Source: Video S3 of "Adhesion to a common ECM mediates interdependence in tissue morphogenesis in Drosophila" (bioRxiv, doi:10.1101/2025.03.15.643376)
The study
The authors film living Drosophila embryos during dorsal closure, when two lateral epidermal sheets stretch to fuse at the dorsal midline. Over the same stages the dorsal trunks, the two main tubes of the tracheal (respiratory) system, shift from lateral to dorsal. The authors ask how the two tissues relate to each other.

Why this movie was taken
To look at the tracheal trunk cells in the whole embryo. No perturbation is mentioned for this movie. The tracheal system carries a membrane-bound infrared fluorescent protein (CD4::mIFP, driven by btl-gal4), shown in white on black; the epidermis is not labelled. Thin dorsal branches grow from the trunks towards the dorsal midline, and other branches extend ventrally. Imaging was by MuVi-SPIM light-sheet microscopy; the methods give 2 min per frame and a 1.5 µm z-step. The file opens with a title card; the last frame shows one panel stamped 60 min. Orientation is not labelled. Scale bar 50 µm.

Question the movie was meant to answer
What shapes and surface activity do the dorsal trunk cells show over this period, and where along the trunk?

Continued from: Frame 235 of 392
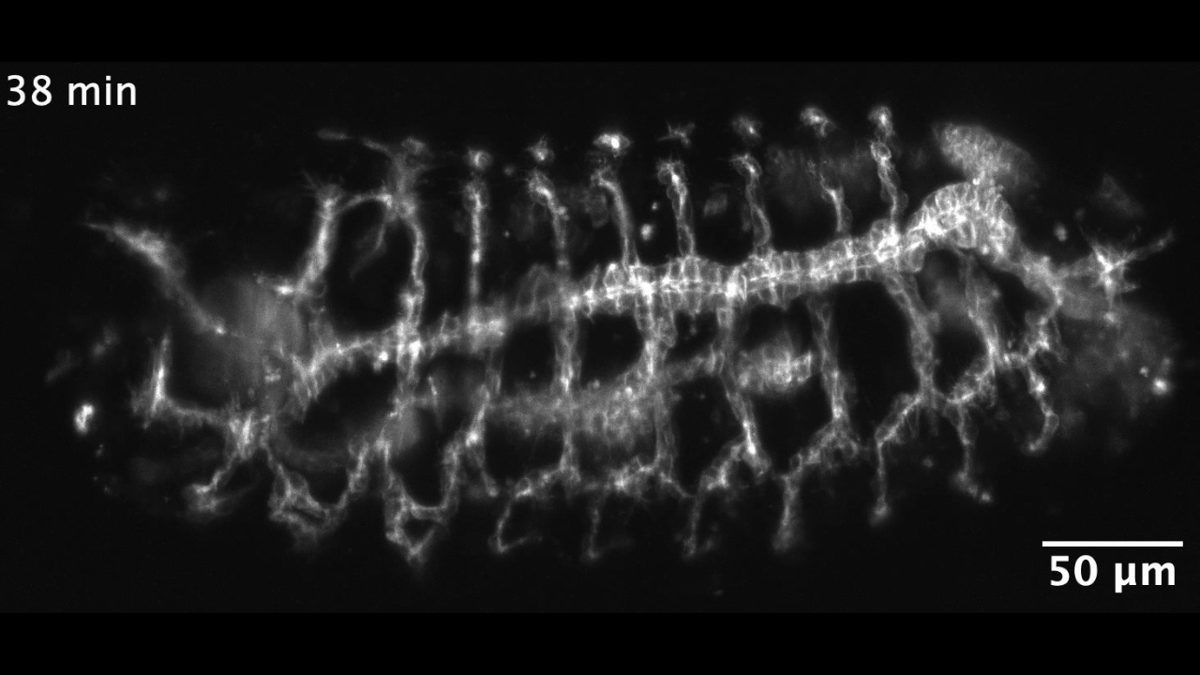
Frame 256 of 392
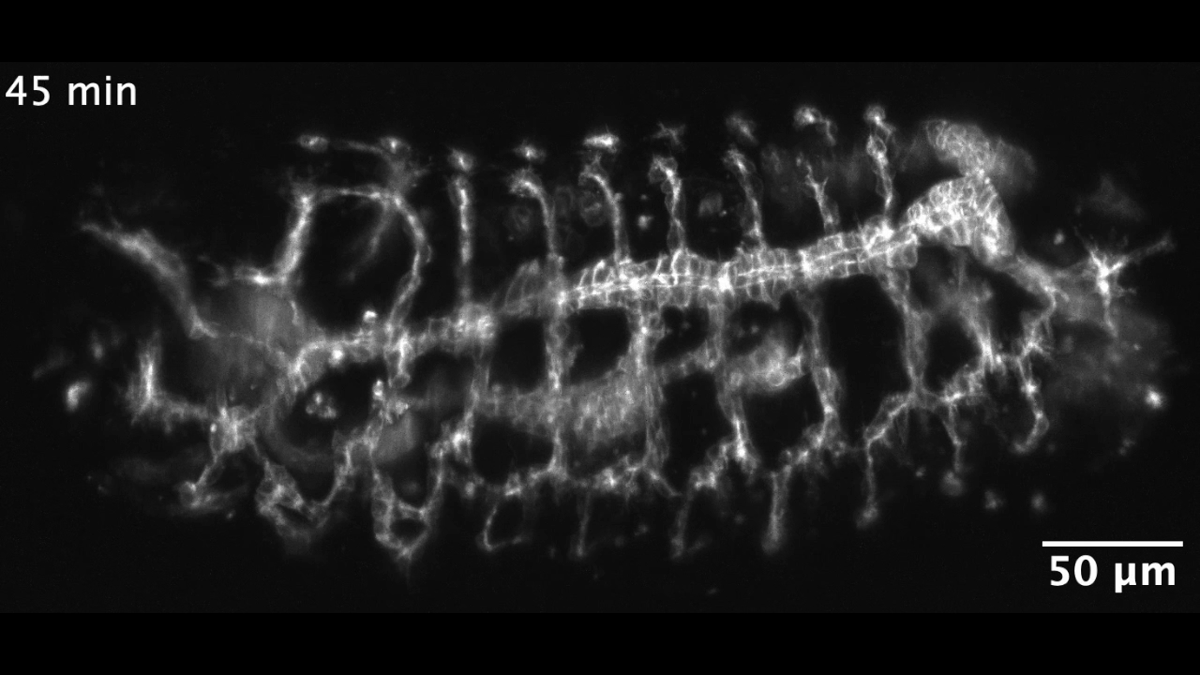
The trunk cells keep remodelling their dorsal faces while the trunk's rise slows: its mid-trunk core gains under 2 µm in 7 min and the anterior trunk less than 1 µm, while all of it slides a few micrometres anteriorly. The mid-trunk domes sharpen into tall, sail-like outlines leaning posteriorly, and cells just behind them show similar slanted dorsal membranes. Between the second and third branch bases, the triangular peak becomes boxier and then lower by 44–45 min, so anterior extensions appear shorter-lived than the mid-trunk ones. Slanting could also come from shear against attached tissue.

The apical membrane now runs as two parallel lines, 3–4 µm apart, along most of the mid-to-posterior trunk. The lumen is probably widening, as dorsal trunks do from stage 14 when luminal secretion expands them (PMC2276865).

The second dorsal branch bows, and several others bend anteriorly near their tips. Those curves are not what strong pulling along the stalks would predict, though a projection cannot measure tension.

Around the anterior trunk, clusters of bright vesicles separate and change position within minutes, one ending on the dorsal side. They are probably macrophages carrying labelled debris, so beads there should not be counted as trunk protrusions.

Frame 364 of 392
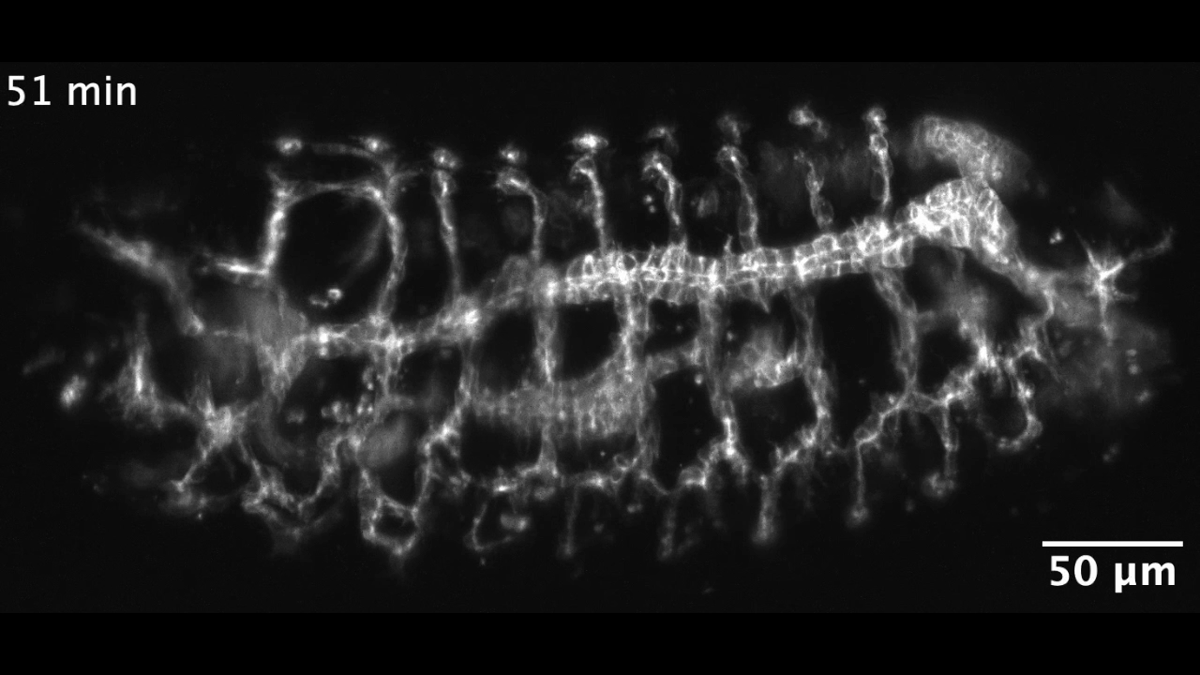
The mid-to-posterior trunk cells now make their plainest protrusions, on both faces. At 46–47 min a thin dorsal spike about 7 µm long appears just anterior to one branch base; from 50 min neighbouring cell tops are ragged and pointed too. In the same segment a blunt corner on the ventral face has drawn out by 47 min into a spike pointing away from the midline. The dorsal face carries more points, but the activity is not purely dorsal. These spikes fit active basal protrusions that explore or grip nearby tissue; passive stretching of attached cells remains possible. The authors' asterisks, shown while the clock is held at 50 min, pick out four sites, each within about 5 µm of a dorsal branch base, in four successive segments. The dorsal spike itself is not the marked point.

The older dome cells have gone from sail-like to rounded, so their lean was temporary. The core rises 1–3 µm mid-trunk but hardly toward the posterior, while anterior trunk and branches slide about 4–7 µm anteriorly and the posterior bend hardly moves, perhaps because head involution pulls the front. The bowed second branch loses its sharp kink. Several near-side branch tips now almost touch their opposite partners at the midline.

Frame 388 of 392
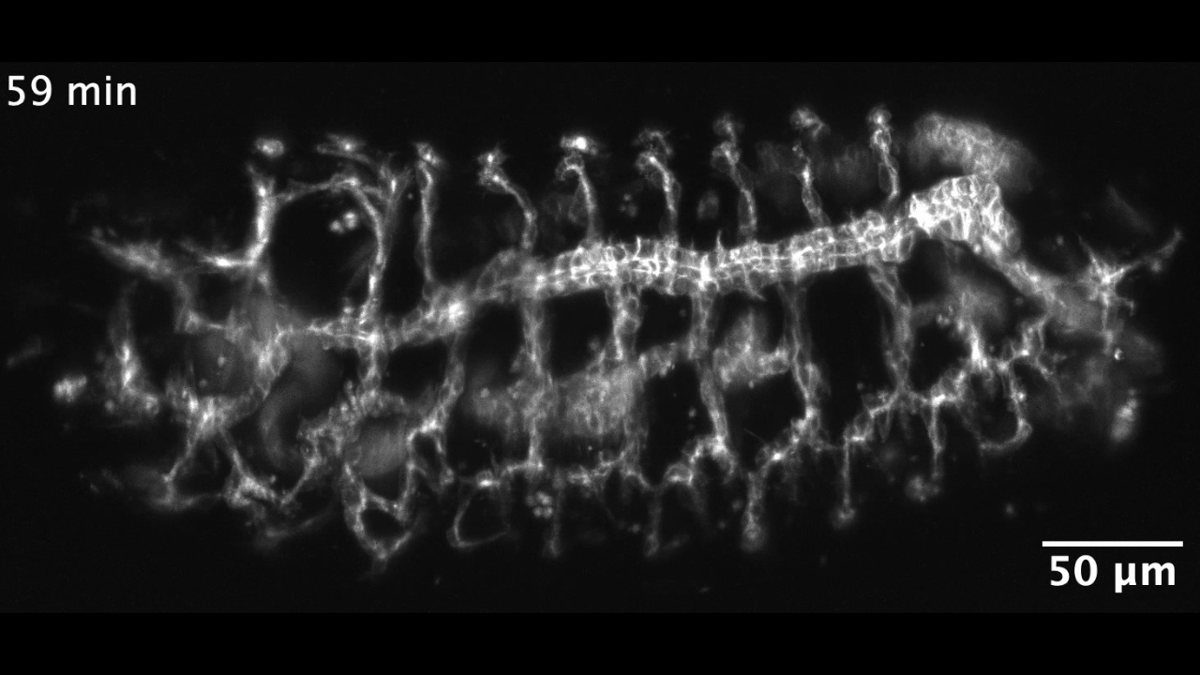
The trunk cells keep protrusions on both faces while the trunk still rises slowly: the core gains 2–3 µm in 8 min, though anterior and middle ventral branches rise by 1–2 µm too, so part of this is shared movement. In the mid-to-posterior trunk, cell tops remain ragged, and the thin spike between two dorsal branches keeps a length of about 7 µm, changing mainly from straight to broad-based and curved. The ventral spike in the same segment also persists. Lasting this long while moving with the trunk argues against passing bodies and fits basal protrusions, probably actin-based, that may hold or probe the tissue around them. The pale dome cells stay broad and rounded, and the anterior trunk ends scalloped without clear spikes, so protrusive shape remains regional.

Anterior trunk and branches slide another 5–6 µm anteriorly while the posterior bend hardly moves, continuing the uneven tissue flow. The bowed second branch curves more by 56–57 min, then straightens near its base, so its tension or attachments probably keep changing. Along the midline, near-side dorsal branch tips close on, and in several segments touch, their opposite partners.

A vesicle cluster beside the bowed branch moves about 25 µm dorsally in 8 min without staying attached to the trunk, consistent with a macrophage.

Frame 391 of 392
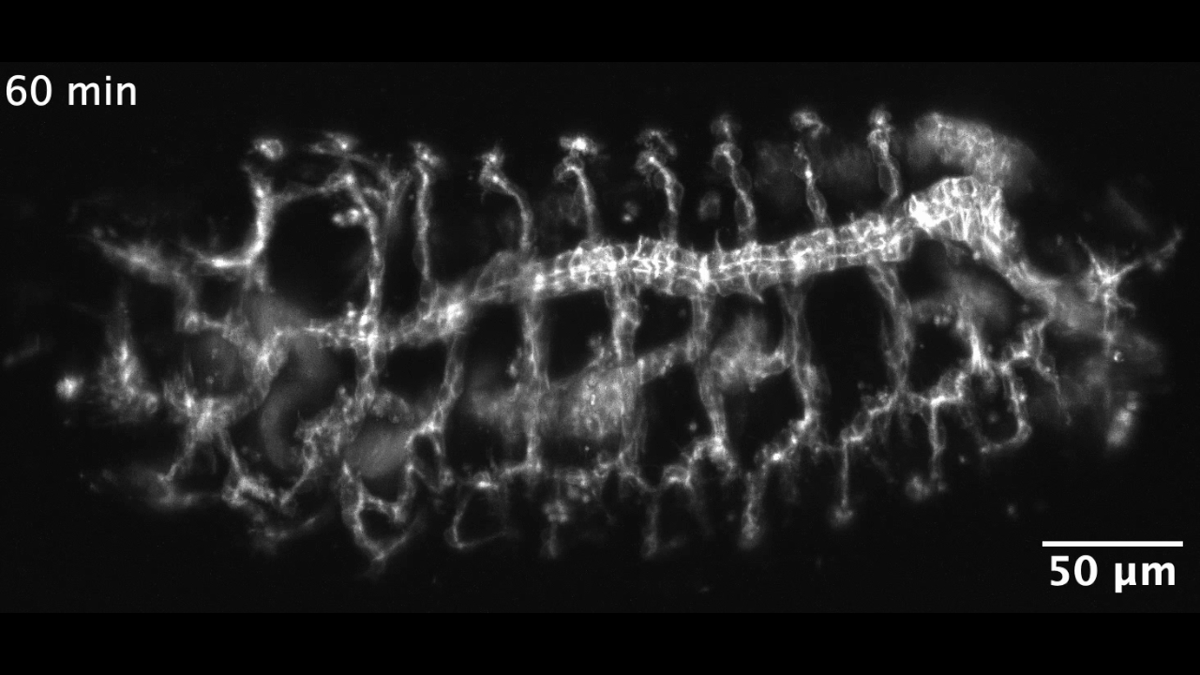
The trunk cells hold their shape over this last minute, with no measurable rise of the core. The pale domes stay broad, the mid-to-posterior cells keep ragged dorsal tops, and both the thin dorsal spike and the ventral spike in the same segment remain. They have now lasted more than 10 min, as expected of stabilised or repeatedly renewed basal extensions.

The fastest changes are outside the trunk. Beside one ventral branch, a triangular outline gives way to a beaded cluster, and vesicle groups near the anterior branches and ventral network rearrange, probably macrophages carrying labelled debris.

Over the hour, the trunk cells formed long-lived domes, shorter-lived anterior peaks and narrow mid-to-posterior spikes, mostly but not only facing the dorsal midline, while the posterior bend went from a narrow peak to a rounded columnar cap. The trunk surface is therefore active while the trunk shifts dorsally, its lumen appears to widen, and its branch tips reach the opposite side's. Whether the protrusions pull, anchor the trunk to the epidermis or are stretched by it would need a labelled epidermis and perturbation.

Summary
The dorsal trunk is a tube whose cells keep apical membrane around a narrow lumen and can extend their basal surface into surrounding tissue. At 0 min it was already continuous, with no clear long extensions. By 12–13 min, cells between the third and fourth branch bases had formed domes facing the dorsal midline. Between the second and third branch bases, anterior cells made narrow points at 34–35 min and a triangular peak at 38 min, which was lower by 44–45 min. The domes became sail-like by 45 min and rounded again by 51 min. From 46–47 min a dorsal spike of about 7 µm, and in the same segment a ventral spike, persisted to 60 min. The mid-trunk core rose throughout, by about 18–20 µm against about 4 µm for ventral branch tips, fastest at 13–21 min. Its single apical line became two lines 3–4 µm apart, probably a widening lumen. The second branch's tip met a strand from the first by about 36 min, and by 60 min several near-side branch tips touched their opposite partners in projection. Cells at the posterior bend, narrowly peaked at first, became a rounded columnar cap. The trunk surface therefore remodelled while the trunk shifted dorsally; what drives that shift remains open.

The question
Partly answered. Trunk cells make broad domes (frames 160–256), transient pointed peaks in the anterior trunk (frame 235), and narrow spikes with ragged cell tops in the mid-to-posterior trunk (frames 364–391). Most face the dorsal midline, but ventral scallops at 30 min and a lasting ventral spike show that the bias is not absolute. The authors' asterisks at 50 min mark four sites in four successive segments, each within about 5 µm of a dorsal branch base, so protrusion seems to be segmental. Spikes are stable over more than 10 min; another movie of the study, with the epidermis labelled, also shows a pointed trunk-cell tip lasting over half an hour. Projection, overlap and minute sampling could still hide short filopodia. This movie cannot show whether the protrusions contact the epidermis, pull or merely stretch.

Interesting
1. Some dorsal branches bowed while the trunk moved, and near-side branches did not shorten. Strong, steady pulling by every branch therefore seems unlikely. Moderately sure, since projection can create curvature. In another movie of the study, a trunk without visible dorsal branches (Dad over-expression) still came about 8 µm closer to the midline, in one embryo. Segmental Talin stripes cross the trunk in those movies, so the protrusions may anchor there; that is a guess. Blocking integrin adhesion only in trunk cells, while tracking both tissues, would test it.

2. Between 21 and 60 min, ventral branches slid roughly 20–25 µm anteriorly, while the posterior bend moved only 6–10 µm. Over the hour, the trunk between the second branch and the bend lengthened by about 8% in projection, perhaps because head involution pulls the front while the bend is held. The gradient is fairly certain, its cause a guess. Tracking trunk cells and epidermis in 3D, including in head-involution mutants, would separate stretch from rotation.

3. Vesicle-filled bodies moved 25–30 µm in 8 min among the branches, about 3 µm per min, the speed reported for embryonic macrophages (PMC5695906), which engulf dying cells (PMC7262594). They are probably macrophages that engulfed labelled tracheal membrane, suggesting that tracheal cells die or shed membrane here. Moderately sure of their identity, less of the source. Co-labelling macrophages and a caspase reporter, then blocking tracheal apoptosis, would test this.

